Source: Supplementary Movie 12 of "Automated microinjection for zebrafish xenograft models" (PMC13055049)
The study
The authors built a microinjection robot for zebrafish larvae and tested it in several laboratories, injecting dyes and human cancer cells at three body sites, in fully automated and semi-automated modes.

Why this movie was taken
It documents the semi-automated mode at the perivitelline space (PVS), the narrow avascular space between the periderm and the yolk syncytial layer. The larva is 2 days post-fertilization, anaesthetised, lying on agarose; the strain is not stated for this movie. The needle holds human breast cancer cells (MDA-MB-231, typically 15-25 µm); needles for such cells have a tip of about 20 µm. The movie is a recording of the robot's touch screen: a central camera view, with control buttons around it. In this mode the robot locates the larva and brings the needle to a preset PVS starting point; the user then controls needle movement, rotation, focus, magnification and pressure pulses. Labels give status, such as height (ZR, mm) or pulse settings (hPa, ms). No fluorescent marker is described for this view. No clock or scale bar is given.

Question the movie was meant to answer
How do the larva, the needle and the injected material behave during a user-controlled PVS injection?

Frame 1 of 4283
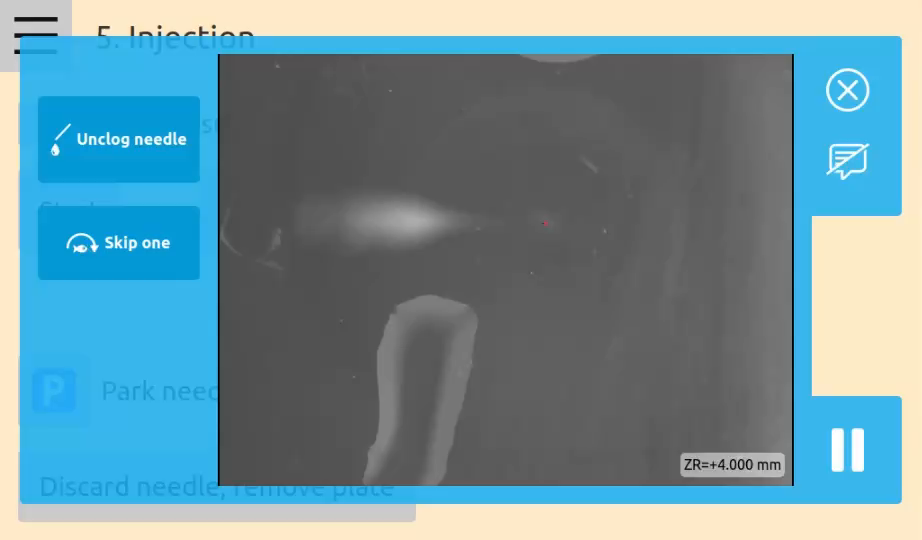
The system is a xenograft host and its graft: an anaesthetised 2-day-old zebrafish larva and human MDA-MB-231 breast cancer cells waiting in a glass needle. At this age the larva still feeds from its yolk, which is enclosed by the yolk syncytial layer and covered outside by the thin periderm. The perivitelline space lies between these two layers, and because it lacks vessels, cells placed there start outside the circulation. In other work, larvae this young tolerate human cells because adaptive immunity is not yet mature, though macrophages and neutrophils already respond, and grafts at this site are used to follow vessel recruitment and spread.

The test is mechanical: the tip, about 20 µm wide and close to the size of a single cell, must pierce the periderm without rupturing the yolk, and pressure pulses must push out cells without clogging or shearing them.

Nothing has been injected yet. No larva with eyes, yolk or tail can be recognised; the blunt, pale-rimmed shape is probably liquid or relief on the agarose. The blurred, tapering glow is probably the needle, held well above the focal plane, consistent with the +4.000 mm height label. Neither puncture nor cell release can be judged here.

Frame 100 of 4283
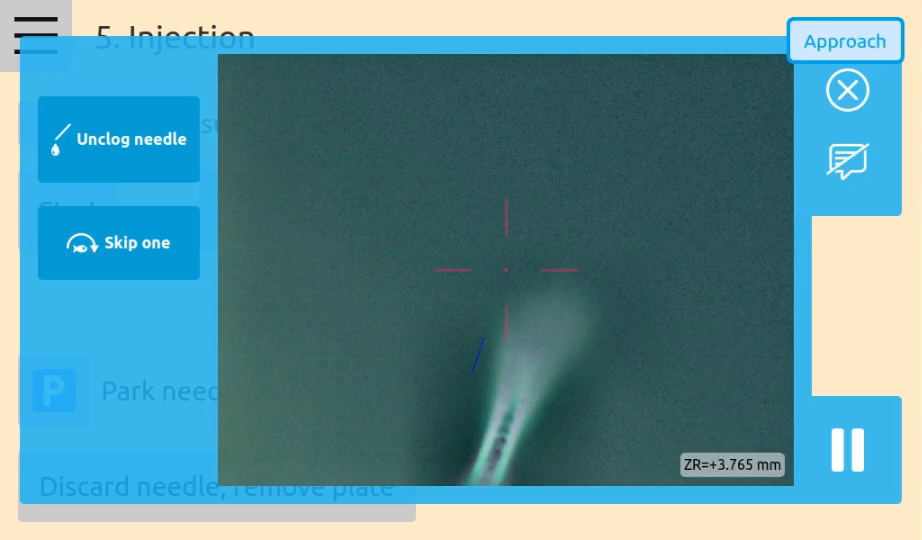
The host has now been found: a larva comes into the overview with a dark eye, a rounded head and yolk region, and a tapering tail, surrounded by a pale halo of liquid. This supports the earlier guess that the empty pale-rimmed shape was liquid on the agarose. A thin film probably keeps the skin wet while surface tension holds the anaesthetised animal in place. No body bending is resolved, though so brief a view cannot test the anaesthesia.

The robot then switches to a magnified view, first positioning, then approaching, as the height label falls from +4.002 to +3.765 mm. The tapering body that sharpens over a tissue-free field is the needle: it narrows along the robot's own needle-axis mark and shows two bright walls around a darker lumen, with no trunk, fin or muscle around it. The dark spots between the walls could be cells, bubbles or optical effects of the glass.

Periderm and yolk boundary are not in view, and neither contact, puncture nor cell release is visible. The graft probably remains in the needle.

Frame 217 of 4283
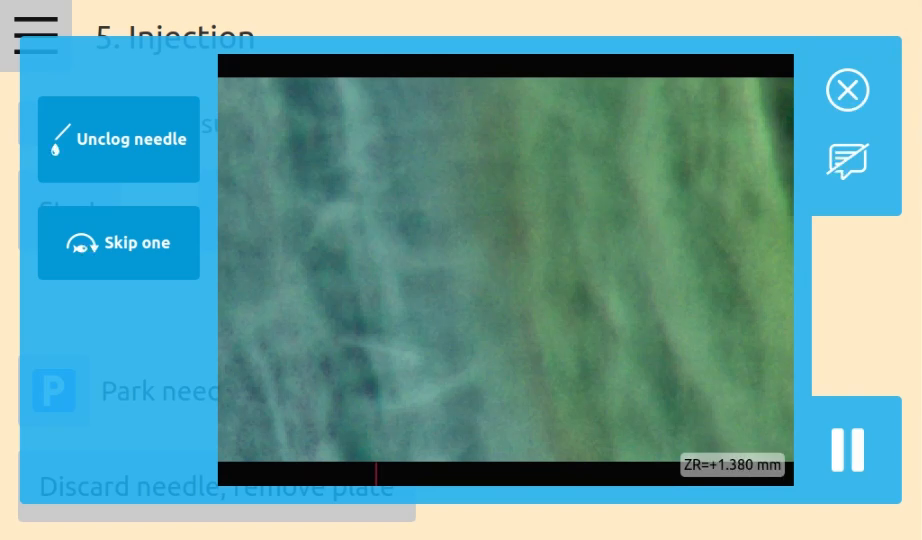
The host's own anatomy now comes into focus at higher magnification, probably at the trunk-yolk border, where the perivitelline space must be found. As the height label falls quickly to +1.970 mm, then in small steps to +1.380 mm, a featureless blur resolves into two adjoining territories. One carries lengthwise bands, faint cross-lines and oblique bright lines, which suits trunk, with notochord or muscle and the septa between muscle blocks. The other, streaked and ending at a bright outer edge, may be the yolk side, although overlying tissue could look similar.

The border is clear midway through the descent but softens while deeper-looking texture sharpens; this is a focal change, not tissue remodelling. The label therefore probably gives the height of the head that carries the optics; no needle tip is in view to show whether the glass descends with it.

No bending of the body is apparent. The periderm, the yolk syncytial layer and the gap between them cannot be separated, and no needle tip, indentation or released cell is visible.

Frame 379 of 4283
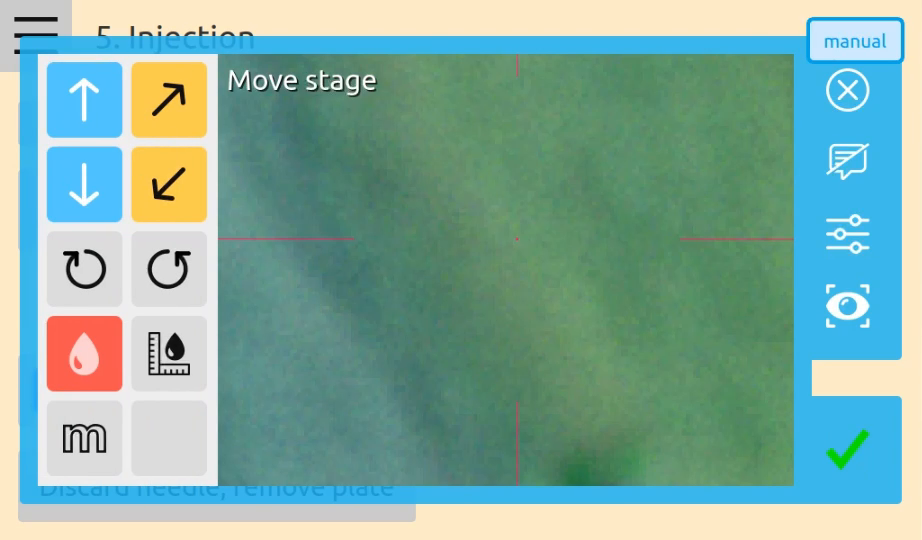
The larva is being lined up so that the needle meets its yolk flank and not its trunk muscle. A wider view confirms last time's guess about the trunk-yolk border: the trunk, with its lengthwise muscle or notochord bands, runs beside a coarsely granular yolk that narrows toward what is probably the yolk extension. The needle reaches across from the dorsal side as a dark, blurred shadow. It overlaps the trunk only in projection, so this is not penetration.

The whole larva then slides beneath the nearly stationary needle without bending, bringing the trunk-yolk border under the tip. This is passive transport by the stage, not a swimming response.

Back at high magnification, "Auto-touch" lowers the label from +1.400 to +1.330 mm and a dark spot persists, probably the defocused tip, although a pigment cell is possible. No dimple or stretch shows that the periderm has been touched. Control then passes to manual; the graft has not visibly left the needle.

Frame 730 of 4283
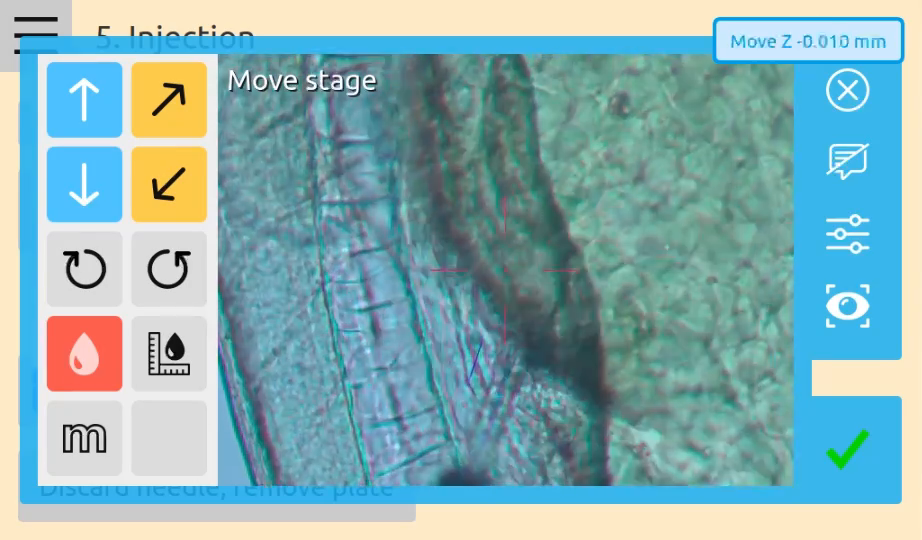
The needle is being driven down into the larva's flank, and the skin at the trunk-yolk border is yielding ahead of it; the graft is still in the glass. During at least twenty 0.010 mm downward steps, a dark disc forms at the tip and then lies progressively farther back along the shaft. It is most likely the meniscus of the liquid film around the glass, so the tip itself keeps going deeper. Beyond the disc the open tube reappears, ending at the trunk-yolk border, and fine tissue lines converge on it, as expected if thin skin puckers under a point load.

The tissue now in focus settles an earlier uncertainty: the lengthwise band is the notochord, whose cross-lines are walls between large vacuolated cells. Their fluid pressure, held in by the sheath, stiffens the trunk axis. Finer-textured ventral tissue lies between it and the coarsely granular yolk.

The edge of the yolk-side wedge bends away from the tip while the notochord stays straight, so the load deforms the softer flank, although refocusing contributes. In the last frames that edge begins to slide back over the tip, so the skin may be giving way. No leaking yolk or released cells appear.

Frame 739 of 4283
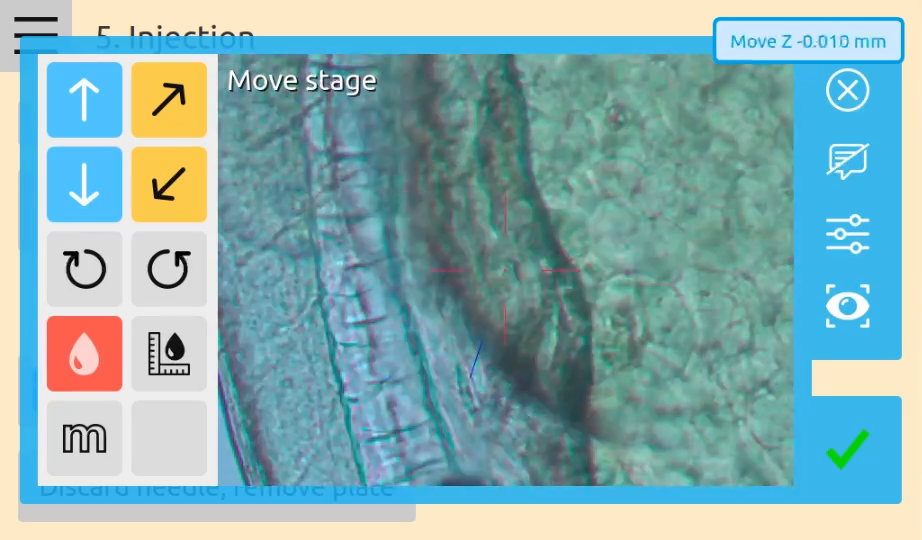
The flank springs back along the needle, most likely because the tip has just broken through the periderm and released the load on it. Within a few frames the dark wedge beside the tip slides toward the needle about three times as far as the trunk does, and covers the end of the tube that was visible before. The view is then stable. A single 0.010 mm downward step is labelled, and such a step should push the tissue farther from the needle, not let it come back; a change this abrupt is also too fast for cells to rearrange and too local for a body twitch. In this study, a sudden shift of skin landmarks around the tip is what the robot reads as puncture.

Refocusing contributes too, as the notochord cell walls are cut at a new level and lengthwise streaks appear in the wedge, possibly folds left by slack skin or compressed tissue. The notochord stays straight.

The tip now probably lies under the skin at the edge of the wedge. The hole itself is not seen, no yolk leaks, and no pulse has been given, so no graft cells should yet be outside the glass.

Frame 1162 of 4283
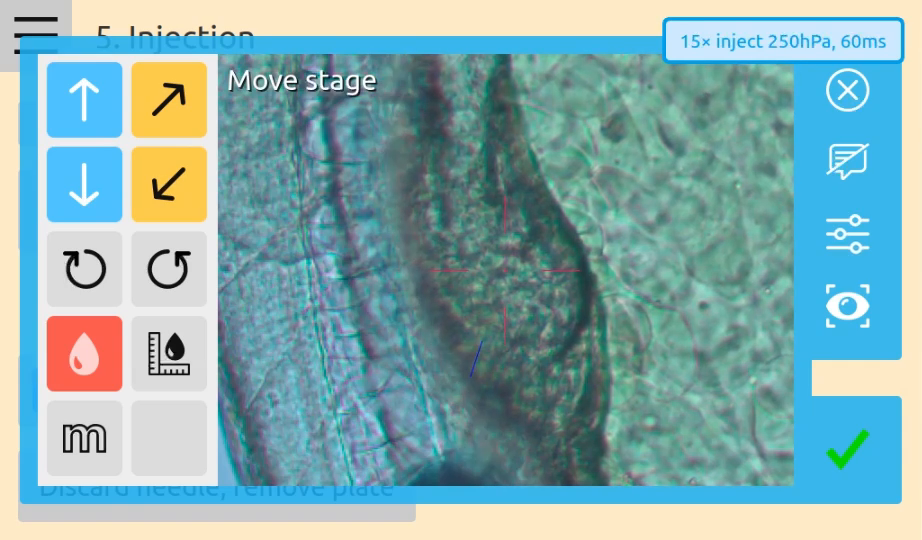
The graft is probably entering the host now: repeated 250 hPa, 60 ms pulses push dense, granular material into the wedge between trunk and yolk, most likely the cell suspension filling the perivitelline space. Five upward 0.010 mm steps come first and change the focus, probably backing the tip off slightly, but the filling continues through 15 pulses while the surrounding tissue stays nearly constant, so focus alone cannot explain it. Coarse grains appear at the centre with the first two pulses and fill most of the wedge by pulse 10. The streaks then largely disappear, consistent with folds being smoothed out, and the yolk-side edge becomes a rounded bulge.

Most of that edge's advance is over by the fifth pulse, including a jump between the fourth and fifth; later pulses add little width. The pocket bulges toward the yolk while the notochord stays straight, as expected if the periderm and yolk yield more easily than the stiff trunk. The sharp margin and lack of a visible plume suggest containment without yolk rupture. Individual cells are not resolved.

Filling inside the wedge also supports the earlier reading that the sudden recoil was puncture.

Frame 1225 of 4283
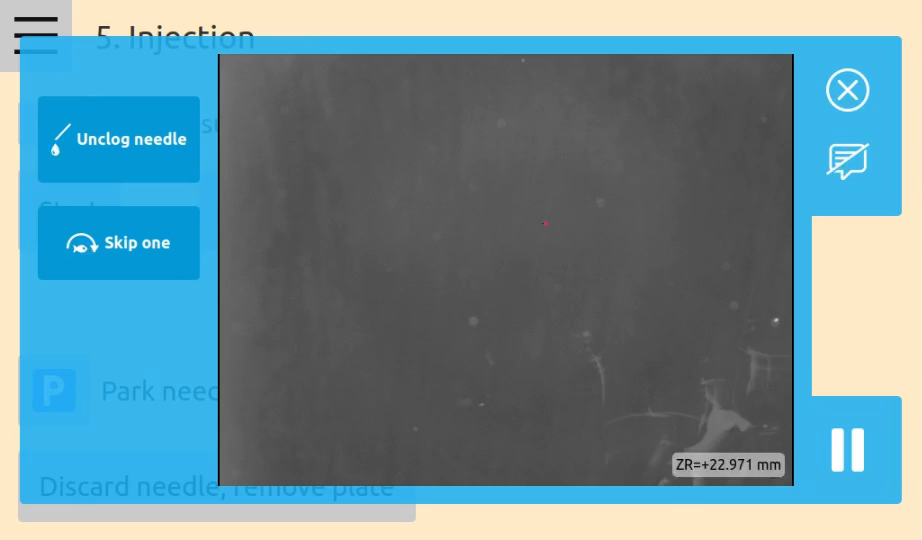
The host and its new graft are out of view, so this interval says nothing about whether the tumour cells stay in the perivitelline pocket. After the last pulse the picture cuts to black, then shows a blurred, tapering needle over an empty, tissue-free field, with the height label switched from ZR to ZL, probably the left-hand plate position. The needle has therefore left the larva, although no withdrawal was seen. No tissue is visibly trailing from it, but it is too defocused to exclude adhering cells or a clog.

The dark view that follows holds ring-like outlines and a bright round spot that stay fixed. They are probably droplets or residue, since the study uses a left-hand plate to make test droplets in oil and to clean needles; I would not call them larvae or cancer cells. The last view, again labelled ZR, shows a nearly bare surface with crack-like marks, probably agarose, and no recognisable larva.

In other work, wounded larval zebrafish skin responds quickly, with basal skin cells sensing and answering the damage (PMC7721437). Here that sealing, leakage back through the puncture and yolk integrity all remain untested.

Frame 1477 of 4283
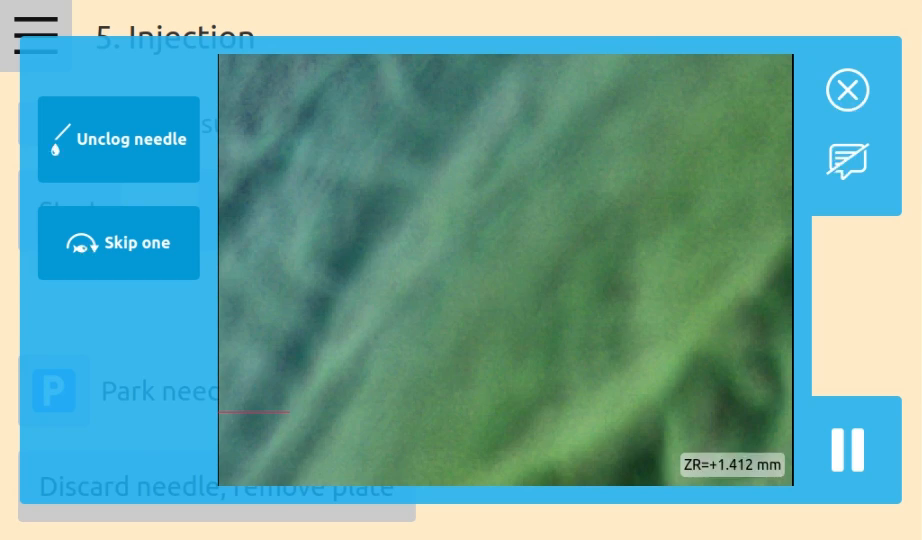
The robot has brought up a second host. The overview crosses mostly bare agarose with scratch-like marks, then shows a larva in its own broad pool of liquid at the edge of the field. The eye, rounded yolk and tapering body can be made out. A scratch also seen near the first animal shows that this larva lies elsewhere on the same plate, so it is a different individual.

During positioning, the tapering needle stands over a tissue-free field; the dark spots between its bright walls could be cells, bubbles or optical effects.

As the label falls quickly from about +4.0 to +1.570 mm, then slowly to about +1.370 mm before settling at +1.412 mm, streaked tissue, probably trunk, appears beside a smoother, coarsely patterned yolk side. A sharp dark border between them at +1.420 mm is lost at nearby heights. Focus, possibly with a small displacement, explains this better than tissue remodelling. No dense graft pocket like the first animal's is visible, and no tip, dimple, puncture or cell release appears, so this tissue looks uninjected.

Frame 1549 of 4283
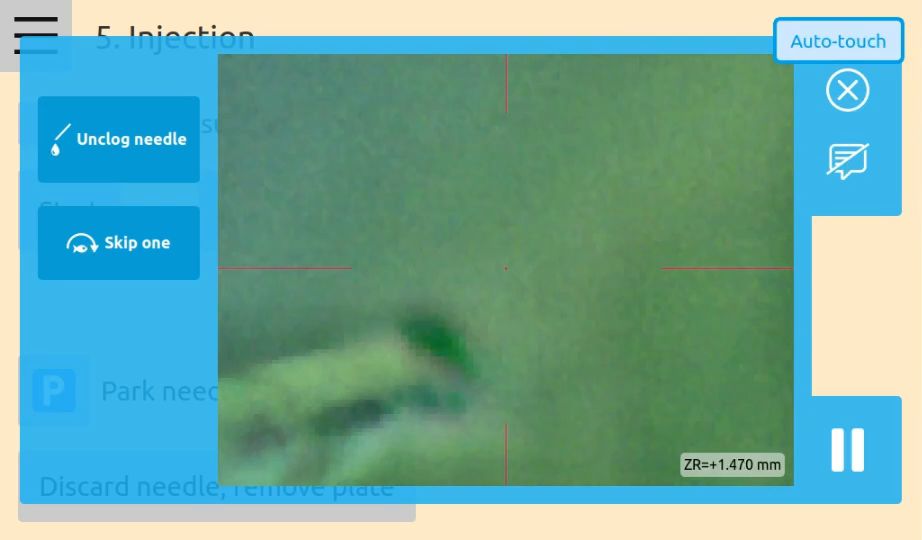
This host still looks uninjected, and the needle is being readied above its trunk-yolk border. The wider view confirms the tissue identities guessed last time. Oblique lines across the trunk fit the septa between muscle blocks, with box-like notochord cells clearer where the axis curves around the rounded yolk. The yolk is coarsely granular and intact along its visible margin, with no graft bulge, as expected for a second animal.

The needle crosses the trunk from the dorsal side as a blurred shadow, so it probably passes over the muscle. The trunk neither bends nor shifts, consistent with anaesthesia. The yolk's brief loss of granularity comes with a lighting change and reverses, so it is not a tissue response.

As "Auto-touch" begins, the blunt tip becomes recognisable at +1.480 to +1.470 mm while the tissue is featureless, placing the tip probably above the periderm. With the tissue so defocused, a slight dimple could be missed; neither puncture nor cell release is visible.

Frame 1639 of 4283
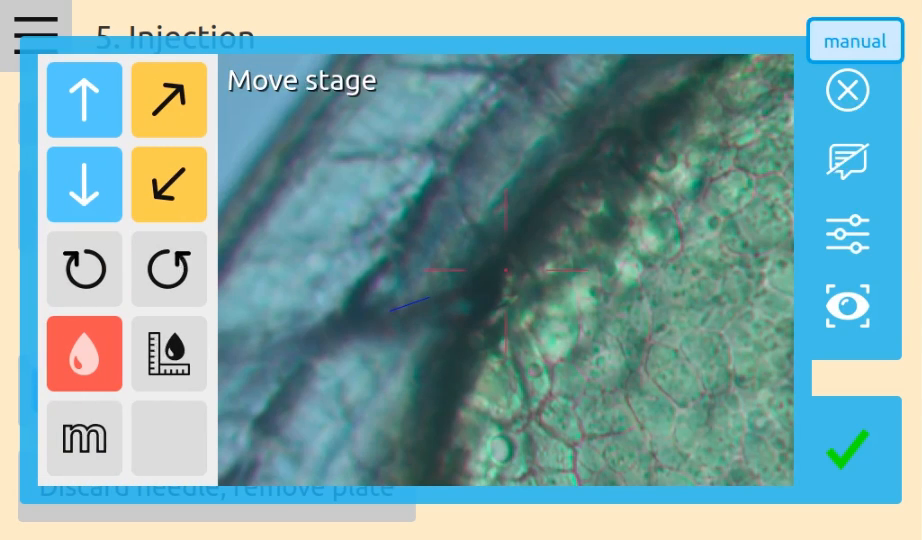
The needle is descending toward this larva's flank, still probably without entering it. During "Auto-touch" the blunt tip stays about equally sharp as the label falls from +1.470 to +1.380 mm, so needle and focus seem to move together here. A broad tissue shadow strengthens on the yolk side as the animal comes nearer, and a pale patch appears just ahead of the tip near the handover, as if it is touching the liquid film or skin.

After control passes to manual, refocusing brings the host into sharp view. Muscle-block septa run obliquely across the trunk. Over the yolk lies a mosaic of polygons, some holding a single small round body. These are probably flat skin cells and their nuclei, since peridermal cells of this age are polygonal with a flat outer face (PMC4169241), although pressed yolk globules could look similar. Bright rounded bodies line the yolk margin; they may be globules or yolk-edge cytoplasm, and no pulse has been shown that would make them graft cells.

The needle is now a blurred shadow crossing the trunk to the dark trunk-yolk border, so it probably lies above this tissue. I see no dimple, yolk leak or clear cell release, and the perivitelline space is still unresolved.

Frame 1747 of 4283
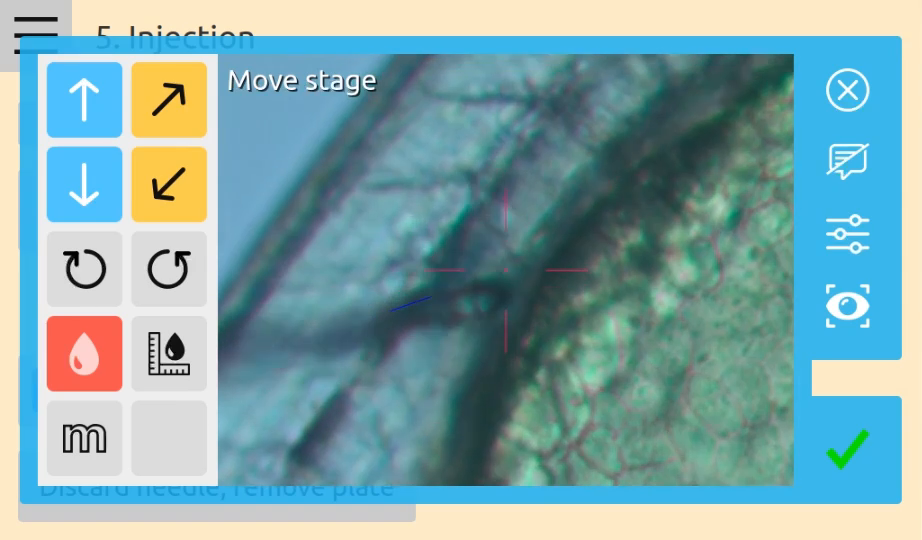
This larva is still being aligned with the needle, and the graft has not visibly left the glass. At first the host stays nearly in place while the tip gradually sharpens over the trunk-yolk border. Later the muscle-block septa, the dorsal edge of the trunk and the yolk margin all shift together past an almost stationary needle. Such a shared shift is probably passive transport by the stage; a needle pressing into the periderm should mainly deform tissue close to the tip. The trunk does not bend.

The shift leaves the tip just on the trunk side of the border. The polygonal outlines over the yolk soften as the tip sharpens, so the tip probably lies above them. The bright bodies along the yolk margin move and blur with the yolk, which supports host tissue over graft.

Two bright rounded spots inside the tip could be tumour cells, bubbles or refraction in the lumen. No clear dimple, leaking yolk or cell release is visible.

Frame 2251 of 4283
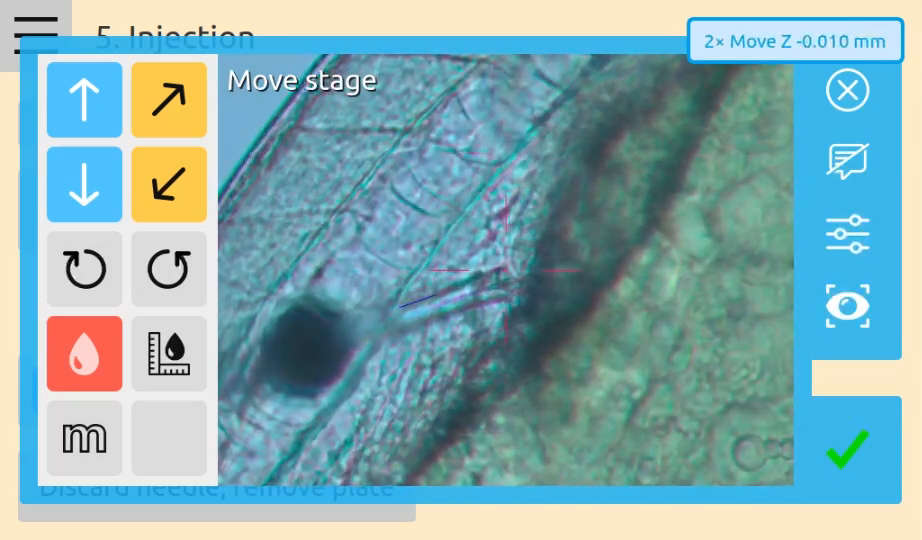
The needle is pressing deep into this larva's flank, and the skin at the trunk-yolk border is probably stretched around the tip. During about twenty-five 0.010 mm downward steps, broken by refocusing, a dark round disc forms near the tip, enlarges, then lies progressively farther back along the shaft. As in the first larva, this fits the meniscus of the liquid film climbing the glass: the notochord runs on undistorted right beside the disc, which a deep skin dimple there should not allow.

Beyond the disc the narrow tube becomes sharp and reaches the border. Arched walls of the notochord's vacuolated cells are now sharp alongside it, so the tip lies at similar focal depth, either inside the flank or pressed into a deep dimple. Tissue just ventral to the notochord shows lengthwise streaks, possibly folds in compressed skin, and the dark trunk-yolk wedge is pushed away from the tip and broadens, although refocusing also contributes.

The notochord stays straight, no tissue has sprung back, and no yolk leakage or clear graft release appears.

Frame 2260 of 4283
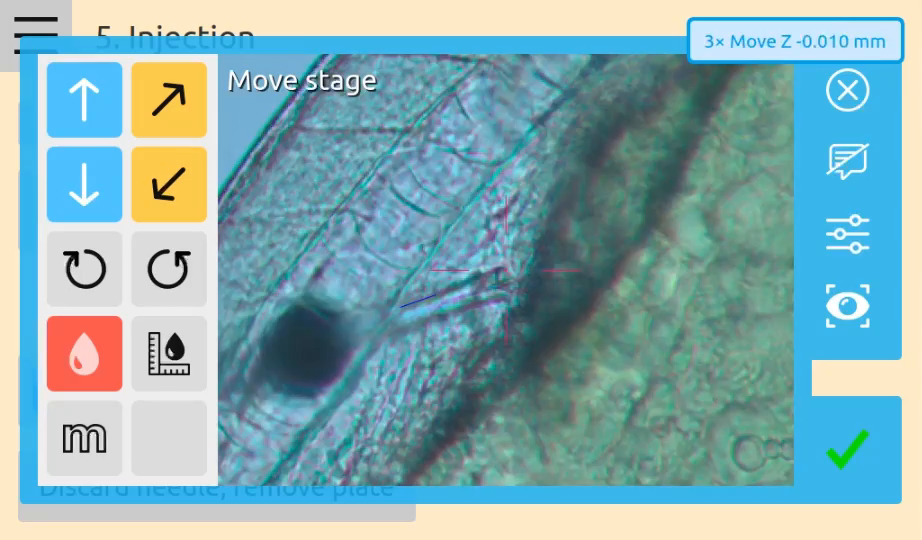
The needle is probably being pushed about 10 µm deeper against or into the flank, and the larva shows no active response. After this third downward step the tip keeps its sharpness and position, while the notochord is cut at a slightly different level. Some arched walls between its vacuolated cells shift or fade, and a rounded cell outline appears nearer the needle. Tissue changing level around an equally sharp tip supports needle and focus descending together. The change is complete within a couple of frames and then holds, as expected for a motor step and not for muscle contraction or cell rearrangement.

Ventral to the notochord, lengthwise streaks sharpen beside the shaft. They could be skin folding under load, but the new focal level could equally reveal them. The dark disc barely changes. The notochord sheath stays straight, the yolk margin looks intact, and no abrupt recoil marks a puncture, so the skin is probably still holding under tension. No graft cells have visibly left the needle.

